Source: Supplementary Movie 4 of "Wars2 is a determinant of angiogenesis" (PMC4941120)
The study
The authors look for genes that influence blood vessel formation, using rat genetics, cultured endothelial cells and zebrafish. Here they test the gene wars2, which encodes the mitochondrial tryptophanyl-tRNA synthetase, in living zebrafish embryos.

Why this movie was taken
It belongs to a set of time-lapse recordings of control embryos and embryos injected with 0.5 or 1 ng of a wars2 translation-blocking morpholino. This one is the 0.5 ng dose. The embryo is Tg(flk:EGFP), in which endothelial cells are fluorescent (shown in grey). Lightly anaesthetised embryos were held in low-melt agarose and imaged automatically by fluorescence microscopy. Recordings start at 20 h post fertilization; frame interval, end time and scale are not given. Single panel, no printed clock. The vessels of interest in the trunk are the intersegmental vessels and the dorsal longitudinal anastomotic vessels. The caption says "whole embryo", but the frames show only a stretch of the embryo, so the match to the paired "vessel detail" movie is not fully excluded.

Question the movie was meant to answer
How do the trunk vessels form over time in an embryo given this dose of wars2 morpholino?

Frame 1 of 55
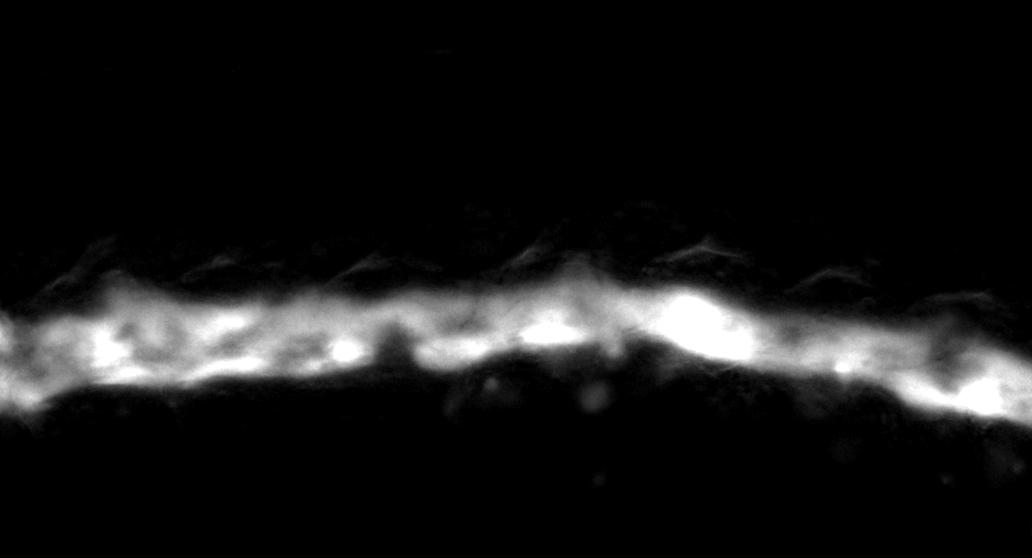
The endothelial cells of the zebrafish trunk have gathered at the midline into the axial vessel cord, from which the rest of the trunk circulation will be built. The flk:EGFP reporter marks these cells as one thick, continuous band, in which the dorsal aorta and posterior cardinal vein cannot yet be told apart. Brighter patches probably reflect crowded or overlapping cells, and the darker gaps need not be lumens.

In normal embryos, VEGF from the somites draws tip cells out of the dorsal aorta from about 20 h. Notch signalling limits how many cells lead, and the sprouts climb between somites as intersegmental vessels. Near the top of the neural tube their tips branch and join into the dorsal longitudinal anastomotic vessels.

Wars2 attaches tryptophan to its mitochondrial tRNA, so its loss should impair synthesis of respiratory-chain subunits. The caption gives 0.5 ng morpholino, but the same embryo appears in the whole-embryo recording captioned 1 ng, so the dose is uncertain and may be the higher one.

Sprouting has barely begun, if at all: the band's dorsal edge carries only a few low bumps, and no vessel crosses the dorsal trunk. Faint, regularly spaced arcs just above probably follow somite boundaries and may not be endothelial. The paper's control embryo already has three short sprouts in its first frame, so this embryo starts behind it, although a small difference in age or trunk level could explain that.

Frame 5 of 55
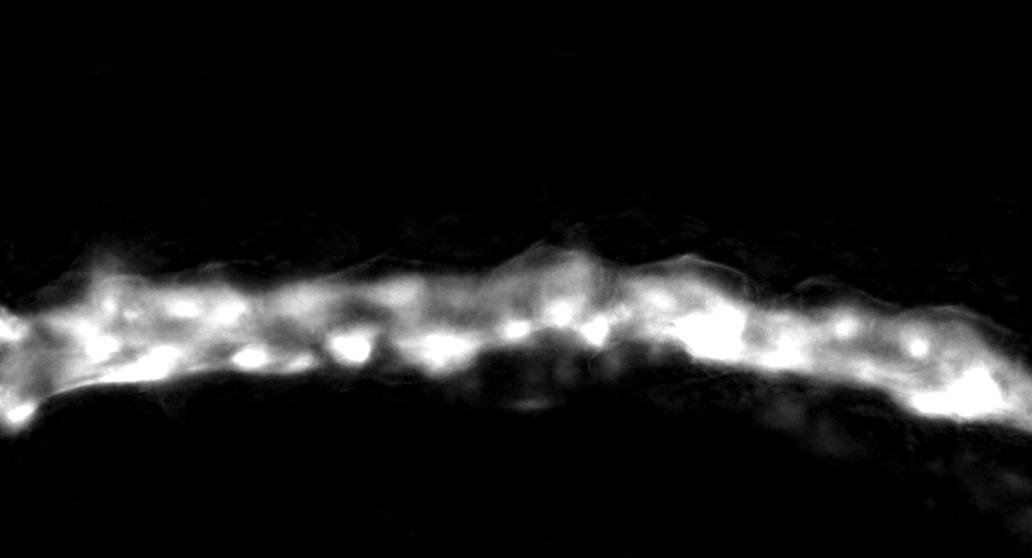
The endothelial cells are rearranging within the axial cord rather than leaving it. An evenly lit band has become a patchwork of distinct, rounded bright cells, many lined up along its ventral side. The ventral notch has largely filled in, and the large bright cluster near the middle has loosened into smaller patches, so cells are probably changing shape and position.

In normal embryos of about this age, venous-fated cells segregate ventrally from a shared precursor under ephrin-B2/EphB4 control; in wild-type live imaging the vein has separated by about 22 h (PMC11441982). The ventral row could reflect that, but rounded cells could also be dividing, or be blood precursors that still carry the reporter. No continuous gap yet divides the two vessels.

Dorsally, two low bumps persist and reach slightly higher, making them candidates for the first sprouts. The faint arcs have barely moved while the cord's edge has approached them, which still fits somite boundaries. The control embryo already has a row of short sprouts at this frame, so sprouting here is late relative to it. One embryo of each kind cannot show whether that is a wars2 effect or a difference in age.

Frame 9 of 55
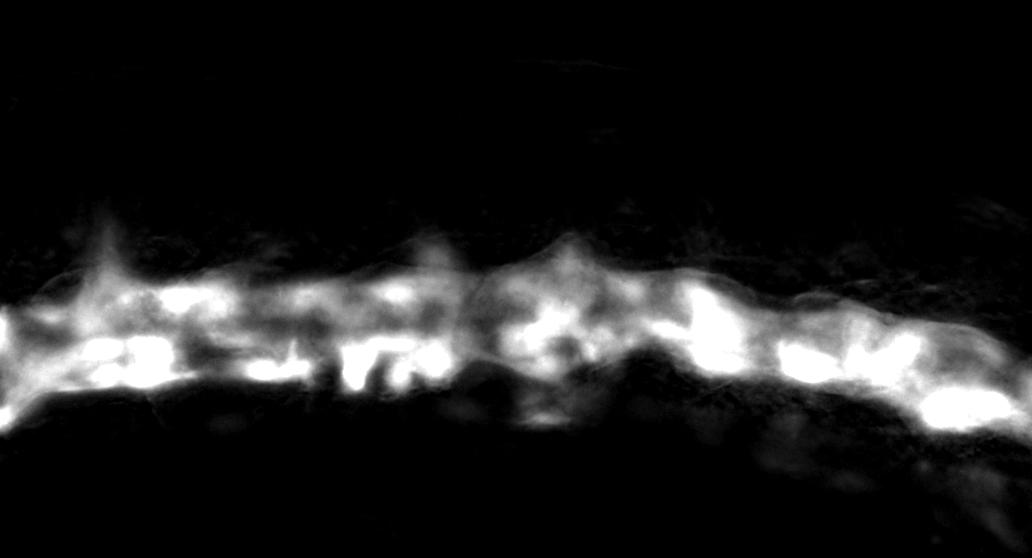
The first intersegmental sprout is now leaving the cord: one of the two bumps picked out earlier has lengthened steadily into a tapered, dim spike on a broad base, the shape expected of a tip cell extending a thin process. A second faint bud has appeared nearer the middle. Its neighbour, the other candidate, flattened and then peaked again, so it is not yet convincing. Sprouts are therefore starting unevenly along the trunk. Normal embryos also stagger sprouting along the body axis, so this alone does not indicate a knockdown effect.

Within the cord, the ventral cells have gathered into larger bright clumps. Two have joined by a bridge and now send short, blunt prongs ventrally. Dark gaps separate this row from the dimmer dorsal cells over part of the cord, strengthening the case for venous cells sorting from the aorta. The gaps are still interrupted and could be spaces between cells or early lumens; clustered blood precursors remain an alternative for the bright cells.

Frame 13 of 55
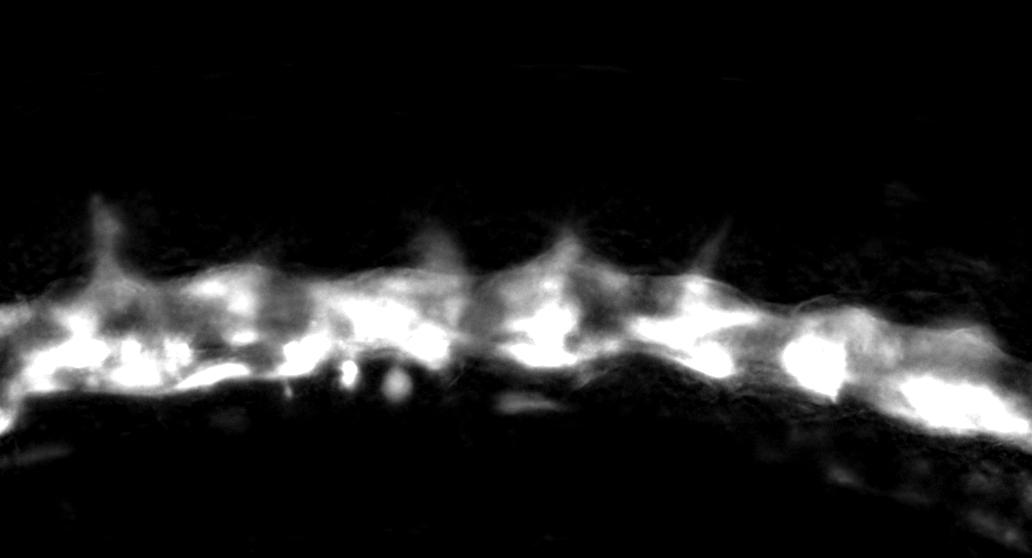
Several tip cells are now leaving the cord. The first sprout has lengthened only slightly, but its upper part has thickened above a narrow neck, probably as the tip cell's body moves into the process. The doubtful candidate has sharpened into a lasting peak, so it now counts as a sprout, while the dim bud beside it has barely advanced. Toward the other end, a thin oblique process has risen quickly, probably a filopodium-like extension ahead of its cell body. The roughly regular spacing fits sprouting at somite boundaries, so the morpholino does not block initiation here. It may delay it: the control embryo has six well-grown sprouts by this frame, where this one has four short ones.

Ventrally, the prongs noted earlier prove to be cells pulling away: one has rounded up and separated, and another has narrowed to a neck and nearly detached. They could be migrating blood precursors or dying cells. Nearby, bright cells have flattened into a thin ventral strand beneath a dark space, possibly the forming floor of the vein.

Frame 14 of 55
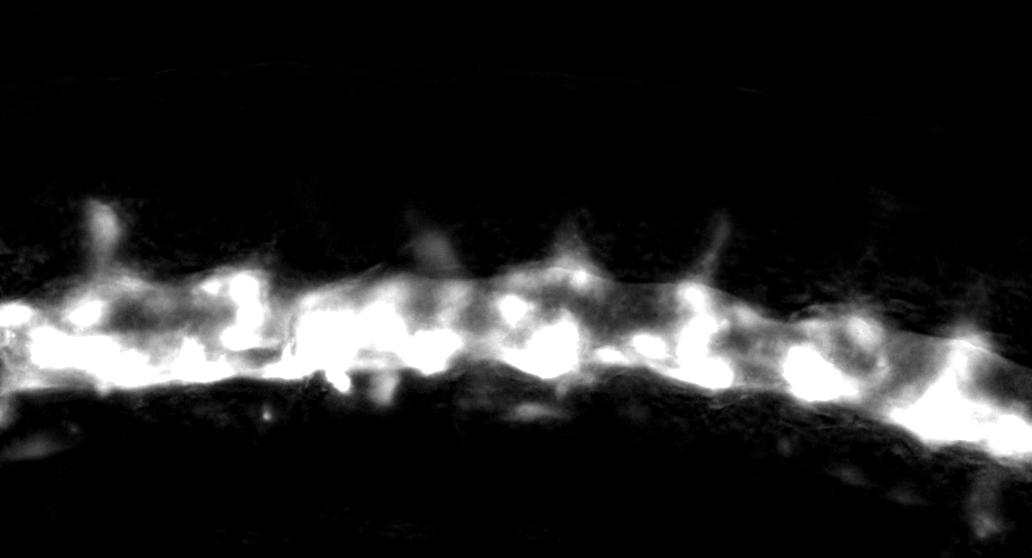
The tip cells appear to hold their positions, but the step to this frame is unlike ordinary development. Brightness, sharpness and cell pattern change along the whole cord at once, about twice as much as between other neighbouring frames, so the recording was probably interrupted or refocused here. Changes across this step cannot be given a speed, and some may be cells entering focus.

The first sprout now carries a bright, rounded body above a dim neck, consistent with the cell body having moved up into its process. The oblique process has thickened and become more upright, so it now looks like a sprout rather than a lone filopodium. The middle two gain no clear height. At the far end, a bright column now reaches the cord's dorsal edge as a low peak, a candidate next sprout.

Within the cord, bright cells border dim oval spaces, possibly early aortic lumen, but possibly just another focal plane.

Ventrally, the rounded cell I called separated now looks elongated and touches the cord; a single frame after a break does not show that it crawled there. A bulb-tipped process below the far end appears abruptly and may only have come into view.

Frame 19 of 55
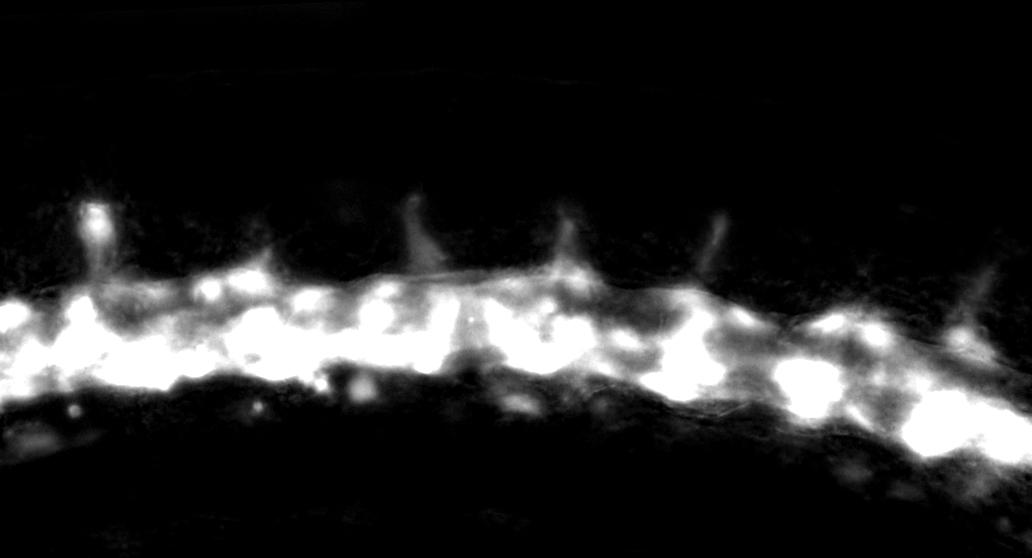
Sprouting is spreading along the trunk while the first sprout gains little height. At the far end, the candidate sprout has sent out a thin oblique process, and the bright column beneath it has broken up: its dorsal cell stays at the sprout's base while the ventral clump draws away. The dorsal cell may be a future tip cell parting from the rest of the cord. The lagging dim bud has risen abruptly into a tapered sprout, and its pointed neighbour has narrowed and lengthened. A bump between the first sprout and this bud peaks intermittently, so it remains only a candidate.

The first sprout's body has grown rounder and brighter without advancing, and several tips now sit at similar heights, less than halfway to the dorsal edge of the embryo. In normal embryos sprouts often pause near the horizontal myoseptum, which could explain this. In the control, however, tips have already passed that level and one reaches the dorsal edge by this frame, so this embryo is clearly behind.

Bright cells increasingly line the cord's dorsal edge above the ventral clumps. The oval spaces near the first sprout have shrunk but remain as small gaps, so a lumen is neither shown nor excluded. The ventral crawling candidate is round again, so its elongated shape was brief.

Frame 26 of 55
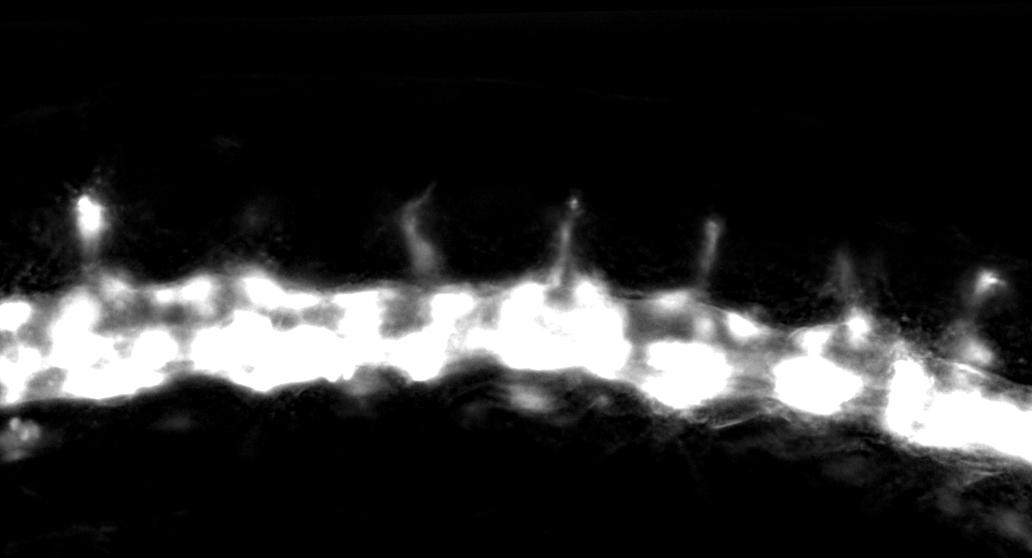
The leading tip cells are held at about the same height, reshaping rather than climbing, while later sprouts catch up to them. The first sprout's body has become narrower and brighter without clear advance. Next along, the broad sprout has bent and extended a fine oblique process, while its neighbour has stretched into a thin stalk with a small bright tip. These shape changes suggest active probing, so their motility is not abolished. A shared pause near the horizontal myoseptum remains plausible, but in the control four of six tips have already reached the dorsal edge and begun to join by this frame. The hold here is therefore longer than in that embryo, as partial Wars2 loss or a general delay would predict.

Recruitment continues: a faint new sprout fills the gap before the far-end one, whose body has now gathered into a bulb above a dim neck. The intermittent candidate beside the first sprout has flattened again, so it remains unproven.

In the cord, another bright column has split into a dorsal cell and a ventral clump, which fits sorting into two layers. Beneath the thin-stalked sprout, bright cells briefly ringed a dim space, then largely closed it, so that space was probably not a stable lumen.

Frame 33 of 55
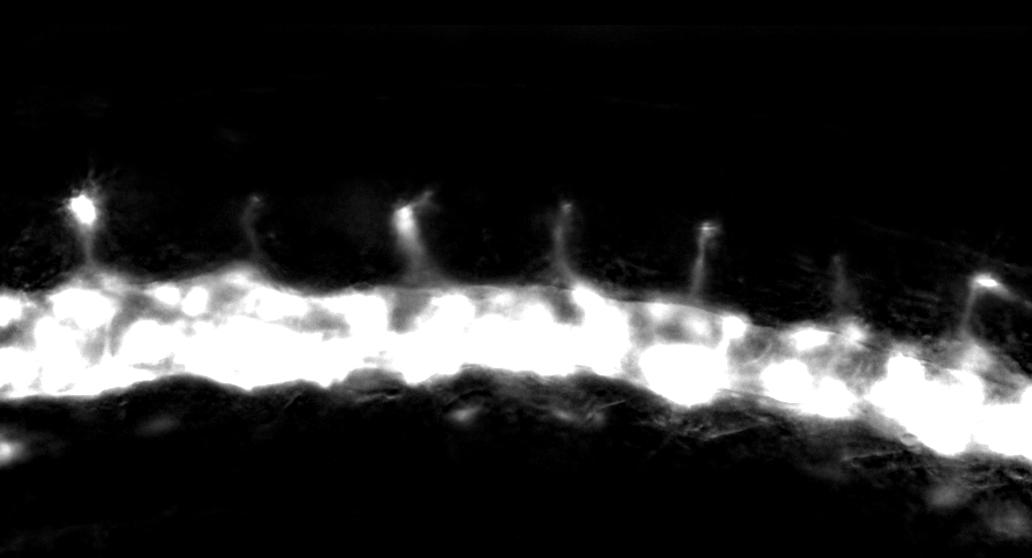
The tip cells are still held at a shared level, and they are now reaching sideways along it rather than climbing. The first sprout's body has rounded up on a thin stalk, with fine filopodia radiating in many directions and almost no height gained. Two other tips have spread laterally: one now carries a small crossbar, and the far-end sprout's head has stretched along the trunk axis above a clearer stalk. In its neighbour with the bent process, bright cell material has gathered near the top. This looks like active probing at a barrier, possibly the horizontal myoseptum, rather than failed motility. In the control at this frame, tips have crossed that level and are joining dorsally, so the pause here is prolonged relative to it.

The candidate beside the first sprout, which I left unproven, is now a sprout: a thin, dim stalk became visible up to its neighbours' height. The faint sprout before the far end remains weak.

In the cord, the ventral clumps look partly fused, but reporter brightness has risen until nearly half the cord is beyond the recordable range, so fusion cannot be told from brightening. A dorsal row of small cells still overlies shifting dim spaces, and no stable lumen is evident.

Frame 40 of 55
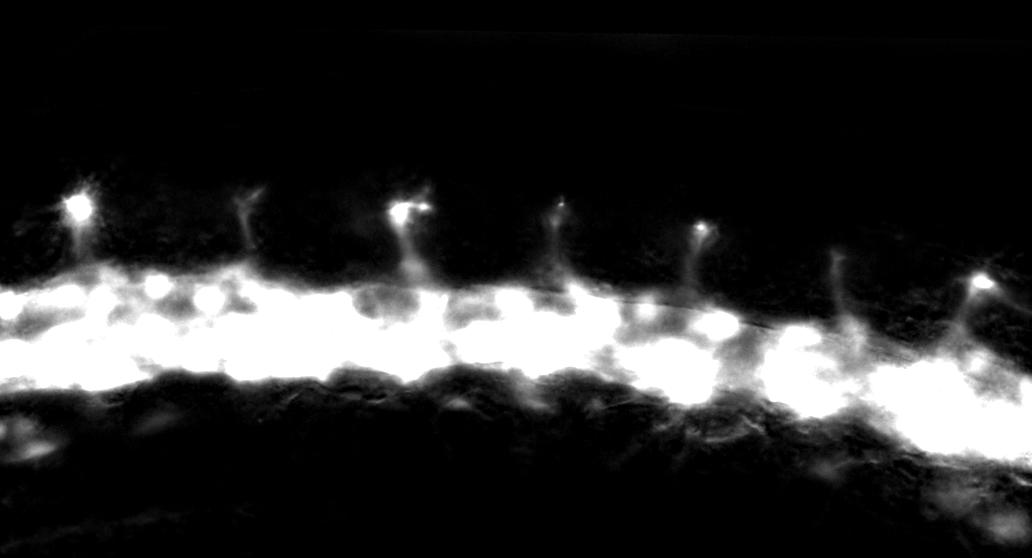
The tip cells remain held at their shared level, now forking and spreading there instead of climbing. The sprout that emerged late beside the first now ends in a small fork. Its neighbour with the bent process has gathered bright cell material into a sideways arm with a second bright spot, more likely a redirected protrusion than a division, since no separate daughter cell is clear. The far-end tip has drawn its elongated head back into a compact body, so lateral reach is reversible. No arms meet between neighbours, so this is not yet dorsal longitudinal vessel formation. The control embryo has a nearly continuous dorsal longitudinal vessel by this frame, which makes the stall here abnormal rather than an ordinary pause.

The weak sprout before the far end now has a continuous thin stalk, so it is convincing, and initiation is not what is failing.

In the cord, the large clump beneath the first sprout is no longer distinct, and the row of small rounded cells along the dorsal side, present since earlier, still lies above dim spaces. This two-layer arrangement may be aorta-vein sorting, but the spaces still change too readily to be called a lumen, and the ventral mass is too bright to resolve its cells.

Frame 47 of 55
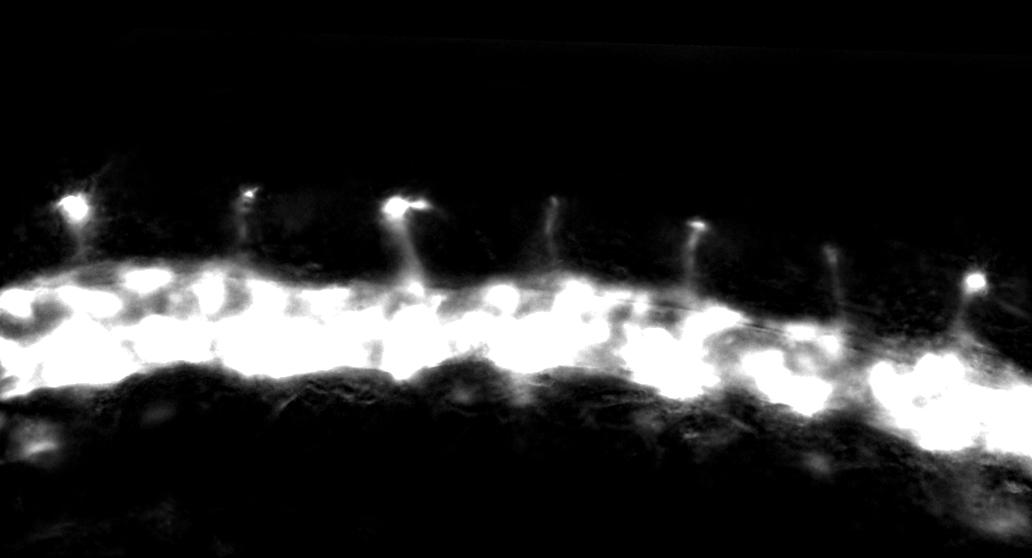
The endothelial cells are making their clearest progress inside the cord, while the sprouts stay stalled. Between the fifth and sixth sprouts, a large clump has opened into a flattened dorsal layer and a ventral mass. The dim space between them appeared early in the interval, then persisted and lengthened, so here I would soften my view that such spaces are too changeable. It may be early aortic lumen, though without visible blood flow it could still be a gap between sorting cells. Elsewhere a dorsal row of cells lies above interrupted spaces, as before. Calling the ventral mass a vein is uncertain: in the control, the ventral strip is dimmer than the band above it and already distinct, whereas here the ventral cells are the brightest, so retained blood precursors or unseparated cells remain possible.

The tip cells gain no clear height and keep remodelling. The late sprout's fork has condensed to a small bright point, the far-end body is rounder, and the fifth tip has flattened sideways. The bright sideways arm persists without releasing a daughter, further weakening division. Stalks remain thin and mostly dim, so few cells may be following the tips, and limited cell supply could contribute to a stall that the control does not show.

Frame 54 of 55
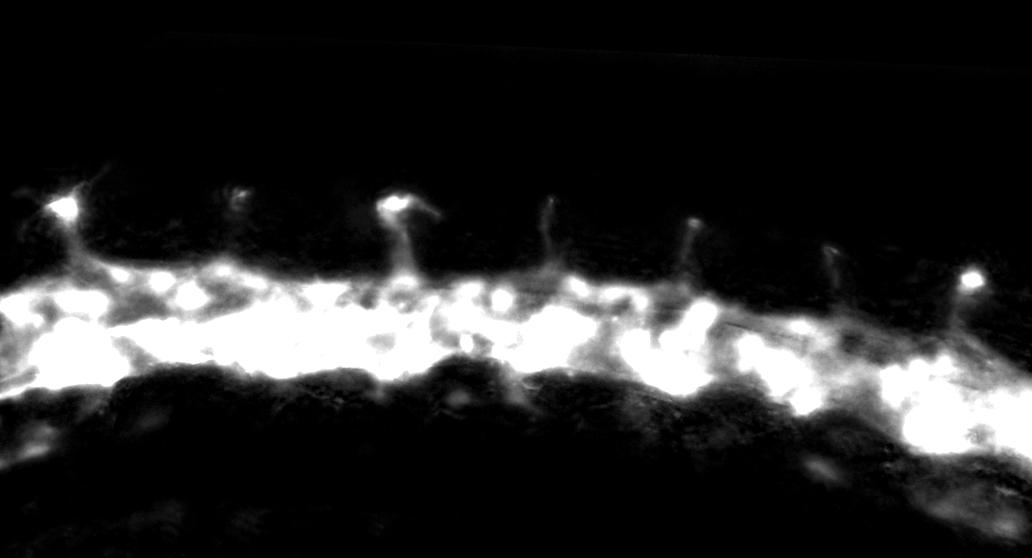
The endothelial cells keep rearranging within the cord, while the sprouts end the interval with no height gained and several weakening. Beneath the first two sprouts, a row of small dorsal cells now sits above dim spaces that have partly merged over the ventral mass, extending the probable sorting into two layers. Falling reporter brightness may also make those spaces easier to see. A small ring at the third sprout's base came and went, so not every space is a stable lumen.

The first sprout's base has broadened and joined an elongated dorsal cell in the cord, which may be a stalk cell being drawn in. This weakens my limited-supply idea for that sprout. The second sprout's tip has lost about half its brightness and its stalk has faded progressively. The fifth tip has dimmed by about as much, and the fourth and sixth less, while the cord has faded only slightly; the first, third and far-end tips stay bright. Thinning or retraction is likely, though focus drift could contribute. The third's sideways arm has lost its second bright spot and become a thin hook, confirming a protrusion rather than a daughter cell.

No neighbouring tips have joined and no dorsal longitudinal vessel exists, although the control has had a nearly continuous one since about frame 40. Sprouts initiated but stalled, consistent with a wars2 requirement.

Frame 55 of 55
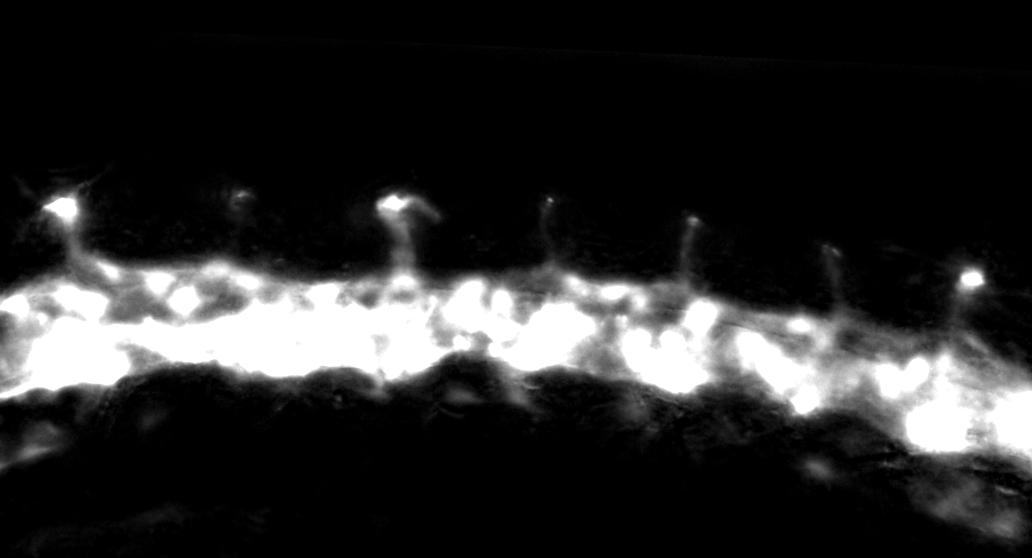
The endothelial cells are still rearranging inside the cord as the recording ends, while the sprouts hold their level. Near the far-end sprout, a bright mass has loosened into a small pair of rounded cells above a larger ventral clump, with a dimmer gap between them. This resembles the earlier sorting into two layers, but over a single frame interval a focus shift could contribute. The dim spaces below the first two sprouts remain open, still without proof of a lumen.

The first tip cell keeps its height and still bears fine filopodia on both sides, so it is still probing. The second sprout's tip persists above a barely visible stalk, so complete retraction is not shown.

The movie therefore ends with seven separate, short sprouts and no dorsal longitudinal vessel, where the control has a complete ladder of intersegmental vessels joined dorsally. Initiation and protrusion survive the morpholino, but dorsal extension does not progress. The difference from the control is far larger than an ordinary pause. Within this recording alone, lasting arrest, a strong general delay and nonspecific morpholino toxicity still cannot be separated.

